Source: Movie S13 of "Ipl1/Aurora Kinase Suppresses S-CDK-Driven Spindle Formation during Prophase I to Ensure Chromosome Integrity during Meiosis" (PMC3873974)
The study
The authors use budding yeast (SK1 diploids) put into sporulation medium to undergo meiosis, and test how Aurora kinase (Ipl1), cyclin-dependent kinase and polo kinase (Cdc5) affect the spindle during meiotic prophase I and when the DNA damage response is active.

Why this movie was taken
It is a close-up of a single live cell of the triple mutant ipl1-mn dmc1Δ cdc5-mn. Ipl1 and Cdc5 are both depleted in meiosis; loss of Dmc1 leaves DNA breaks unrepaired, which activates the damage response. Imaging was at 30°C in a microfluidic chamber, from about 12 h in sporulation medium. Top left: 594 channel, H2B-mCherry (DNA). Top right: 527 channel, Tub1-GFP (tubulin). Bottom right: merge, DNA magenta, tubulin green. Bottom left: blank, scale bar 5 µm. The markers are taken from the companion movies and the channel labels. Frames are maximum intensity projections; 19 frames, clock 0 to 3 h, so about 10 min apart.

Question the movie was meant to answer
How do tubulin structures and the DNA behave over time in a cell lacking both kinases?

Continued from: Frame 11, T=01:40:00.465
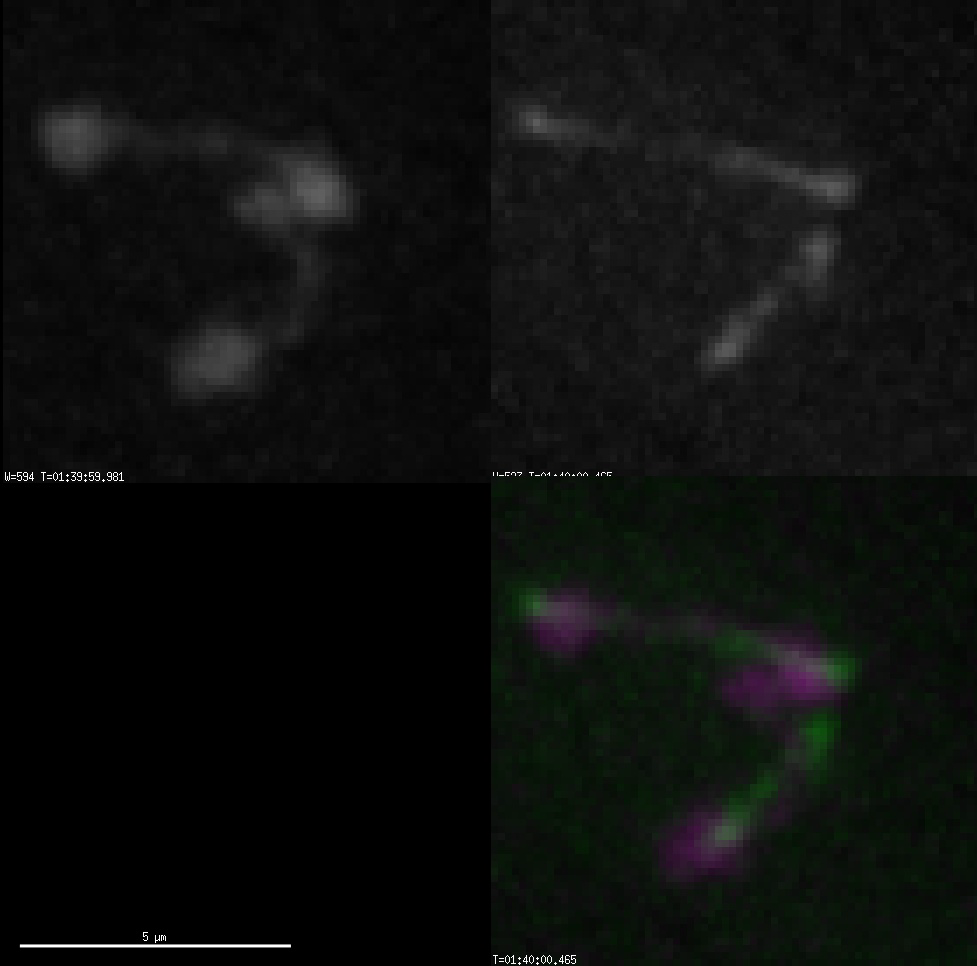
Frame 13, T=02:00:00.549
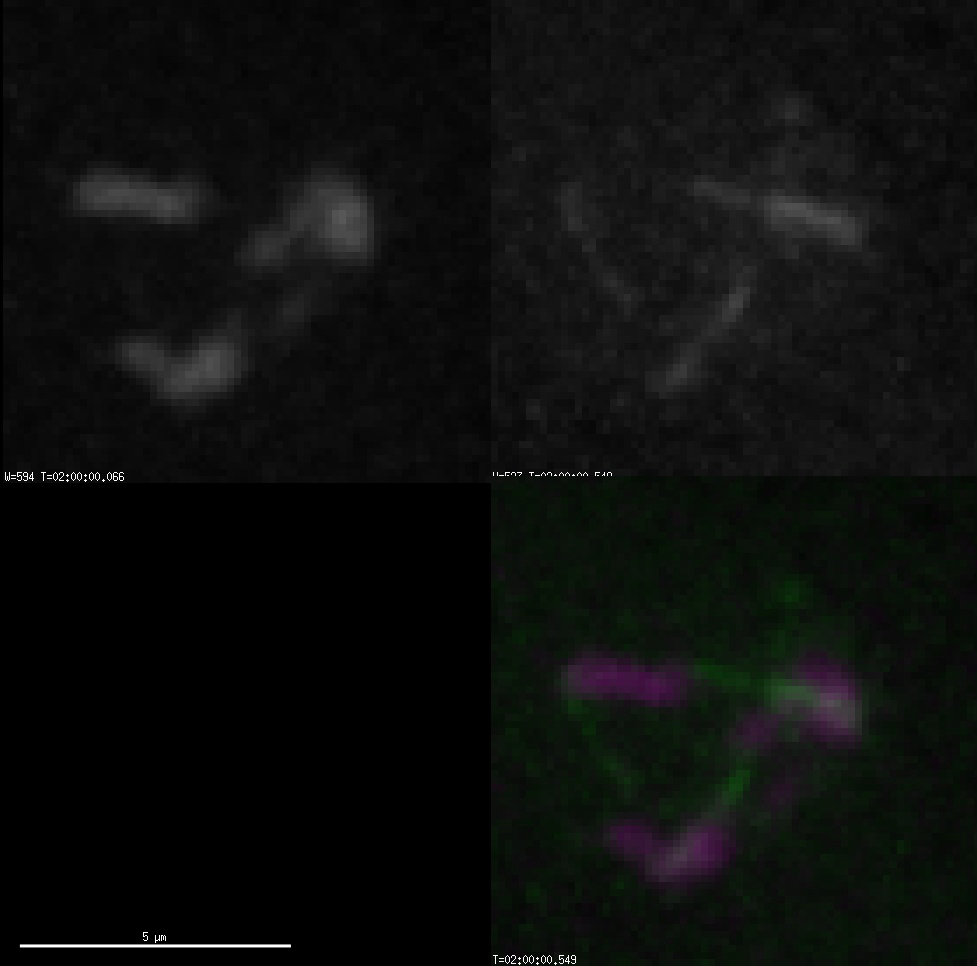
The long upper spindle-like array has come apart in its middle, so the elongation I described was not a stable end state. Within ten minutes the tubulin joining its two ends fell to background: a rod of about 3 µm remains in the chromatin mass at the inner end, while at the outer end only a short stub is left, lying beyond the chromatin and pointing away from the old link. Midzone overlap probably slid apart or depolymerized, with nothing to stabilize it.

The stub was then replaced by a thin, faint line of about 2.5 µm, running from the outer end through a DNA-free region. This fits cytoplasmic microtubules growing from a spindle pole body, and supports calling that outer end a pole.

The chromatin strand thickened, then parted, and its DNA gathered into a rod about 2.6 µm long, toward which the inner array's thin tip has lengthened again. Recoil of stretched chromatin is a likely cause. The lower bundle persists, but its chromatin has bent and extended a side lobe. Three H2B groups now look more separate, though without an envelope marker nuclear division remains unproven.

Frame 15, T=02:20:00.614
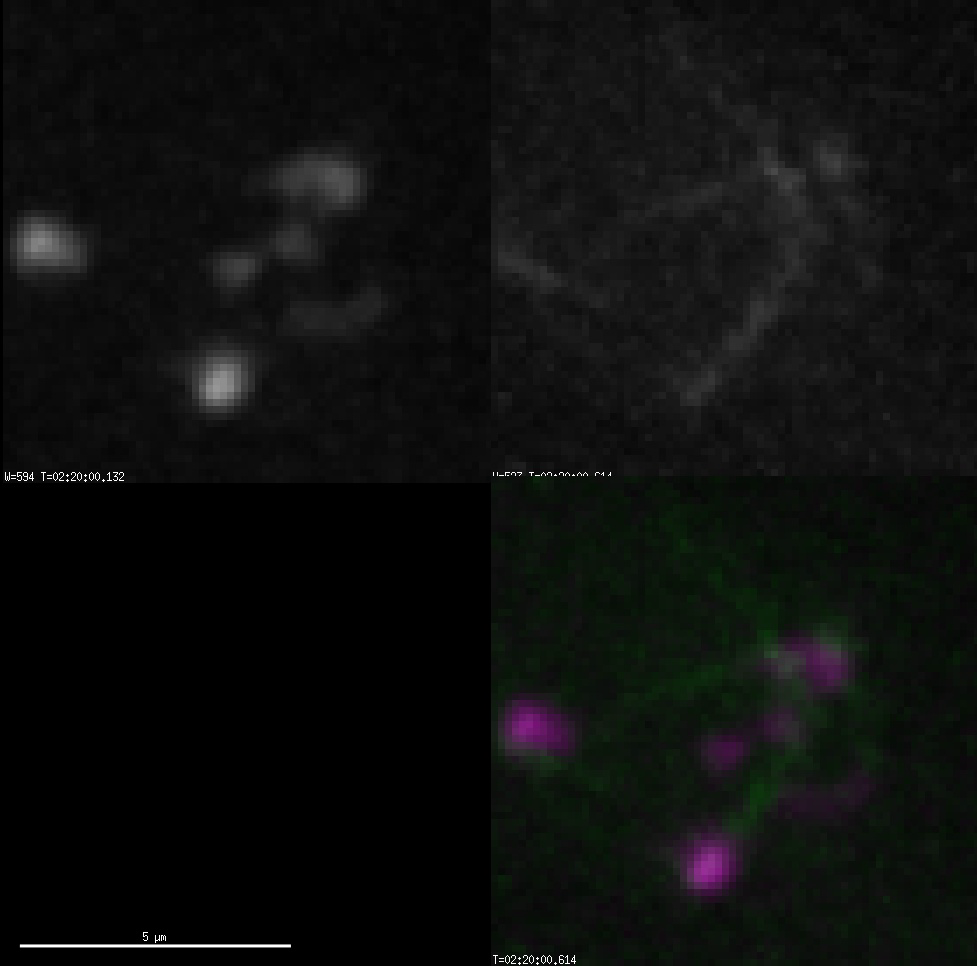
The cell is gathering chromatin tightly at its outer microtubule ends while leaving scattered pieces between them. The outer rod first thinned and moved outward, then within ten minutes drew into a bright mass about 1.5 µm across; the lower V-shaped group likewise shrank to about 1.5 µm. Their peak H2B rose by about 60% while their total H2B grew far less, so this is mainly compaction. Chromatin reeled in to poles as kinetochore microtubules shorten would do this, as could packing of nuclei at the end of a division; seeing them end-on could contribute.

The lower bundle has roughly doubled to 5 µm and curves up to one of two tubulin foci, about 1 µm apart, in the inner mass. From there a faint line again runs toward the outer mass; since the upper link had dropped to background, microtubules probably regrew from the inner array. Other faint lines leave the outer end and the inner foci through DNA-free regions, the inner one for about 3 µm, which fits cytoplasmic microtubules from poles. Two bundles sharing an inner region suggest two spindles, but poles are unmarked.

The inner chromatin has broken up into a cap, two small lumps and a faint arc. These may be lagging chromosomes or, with unrepaired breaks, torn fragments.

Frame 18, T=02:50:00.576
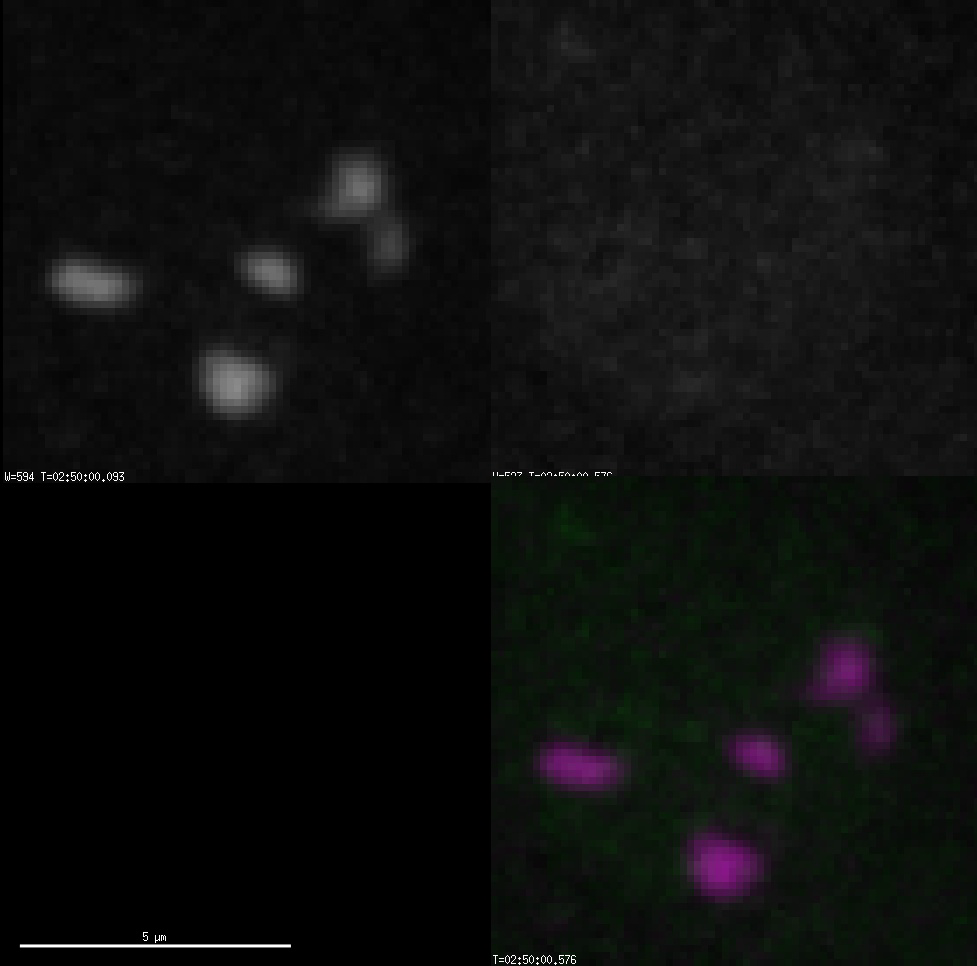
The cell has now taken down its microtubule arrays, leaving the scattered chromatin behind in separate pieces. The bundles were already fainter at 2:30, and by 2:40 only a weak focus remained, off the DNA between the outer and lower masses; now just diffuse tubulin is visible. Bleaching cannot explain this: in a companion movie of the same strain with the same clock, most neighbouring cells keep bright arrays at this time. Losing the bundles this quickly while a haze persists fits depolymerization into soluble tubulin. This could reflect falling kinase activity at exit from a division-like state, or a failing cell. In mitotic yeast, Ipl1 takes part in spindle disassembly (PMC12008175), so low Ipl1 evidently does not block it here.

Without pulling microtubules, the chromatin is consolidating. The two small inner lumps became one brighter body, while the faint arc vanished as a lobe appeared beside the upper mass, possibly its retracted DNA. The outer mass drew inward by about 1 µm, as if released from tension, but the masses stayed apart. They may be held in separate nuclear compartments, and their unequal sizes argue against orderly segregation.

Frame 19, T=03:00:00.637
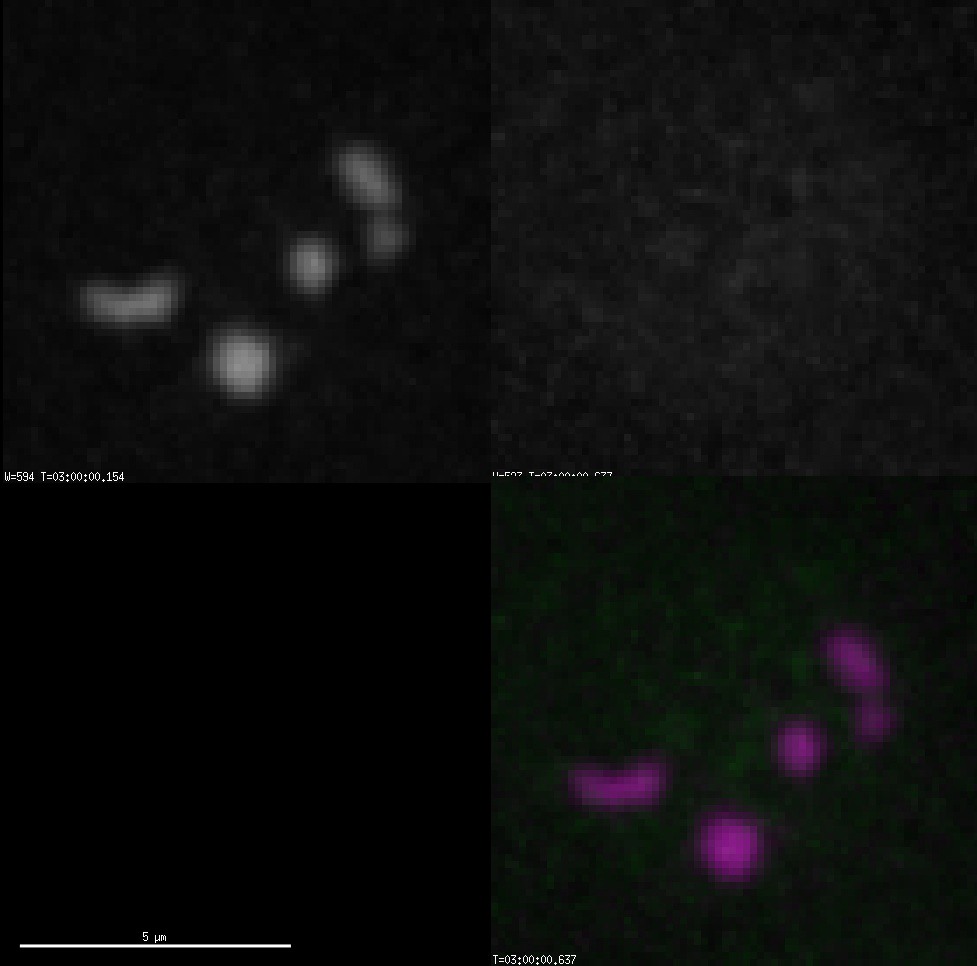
The cell hasn't rebuilt a spindle: tubulin stays a faint, diffuse haze with no bundle or focus for a second ten-minute interval, which makes sustained disassembly more likely than a brief regrowth gap, though very thin microtubules could be missed.

Without visible bundles, the chromatin bodies still shift and change shape. The bent outer mass came about 0.9 µm closer to the round lower one, and the small middle body moved about 0.8 µm, ending about 0.5 µm nearer the upper pair. These are probably passive movements of nuclear compartments or relaxing envelope, although cell rotation could contribute. The lower mass rounded up, but the outer and upper ones lengthened, so my claim that the chromatin is consolidating was too general.

Overall, this cell with both kinases depleted built microtubule arrays, extended them repeatedly and scattered its DNA unequally before losing them. Low Cdc5 evidently didn't prevent that. One cell can't show what Ipl1 depletion itself caused, but in the companion dmc1Δ cdc5-mn movie, with Ipl1 present, arrays stay short. That fits other work in which Ipl1 prevents spindle assembly in prophase I (PMC5733479).

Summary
In a yeast cell the nuclear envelope stays closed, so the spindle forms inside the nucleus. Normally, unrepaired breaks, as in dmc1Δ, hold the cell in prophase with its spindle pole bodies unseparated. This cell already had a substantial Tub1-GFP array at 0 h, beside a single H2B mass. The array lengthened at 10 and 30 min and fell back at 20 and 40 min while the DNA stayed together. From 50 min extension persisted, and by 1:00 two bundles carried unequal chromatin masses apart. After 1:10 two tubulin foci separated within the largest mass at about 0.2 µm per minute and stretched it, while another bundle persisted below, giving two spindle-like arrays by 1:40. The upper array lost its middle by 1:50 and its DNA strand parted by 2:00; a faint tubulin link then partly regrew. By 2:20 the outer and lower DNA had compacted sharply. Tubulin bundles faded from 2:30 and were gone by 2:50, leaving four or five unequal, compact H2B bodies at 3:00. Motor sliding and microtubule attachment to chromosomes probably drove the scattering, but neither was measured.

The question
The movie answers the descriptive question clearly for one cell: tubulin formed dynamic, spindle-like arrays that first lengthened and shortened (0:00 to 0:40), then stayed extended and multiplied (1:00 to 1:40), and finally disassembled (2:30 to 2:50). The DNA went from one mass (0:00) through stretched, unequal masses (1:00, 2:00) to separate bodies (3:00). So normal Cdc5 levels were evidently not needed for array extension or DNA scatter here, although Cdc5 depletion usually arrests cells before the meiotic divisions (PMC10987667). The cause is only partly addressed. Array assembly preceded the movie, and poles, kinetochores, envelope and damage signalling are unmarked. The companion movies help: arrays stay short in dmc1Δ cdc5-mn cells over four hours, while a minority of triple-mutant cells have long ones at any time. This supports restraint by Ipl1, as other work reports for prophase I (PMC5733479), but cannot show whether the damage arrest still held in this cell, which is not typical of its field.

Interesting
First, extension reversed twice before it lasted. Cohesin, or chromatin attached to both poles, may have acted as a spring until links gave way. A companion ipl1-mn dmc1Δ cell, with Cdc5 not depleted, also extends and collapses repeatedly, so low Cdc5 is not needed for the reversals. The reversals are clear, the cause a guess, and tilt contributes some uncertainty. Marked poles (Spc42), faster 3D imaging and Rec8 cleavage would test it.

Second, one array became two, resembling meiosis I followed by meiosis II. The cell could have escaped arrest, or reduplicated poles without normal divisions. I am moderately sure of two arrays, unsure which cause. Counting Spc42 foci and deleting NDT80, which blocks prophase exit, would separate these.

Third, the cell disassembled its arrays with little Cdc5, leaving unequal DNA bodies. Falling cyclin-dependent kinase activity could explain this, but so could cell death. The bodies may include torn chromosomes. Disassembly is fairly certain: most cells in the companion field on the same clock keep bright arrays, so bleaching is not the cause. Fragmentation is speculative. A viability dye, a kinase activity sensor, an envelope marker, and break-free spo11 mutants with chromosome-arm tags would test these ideas.

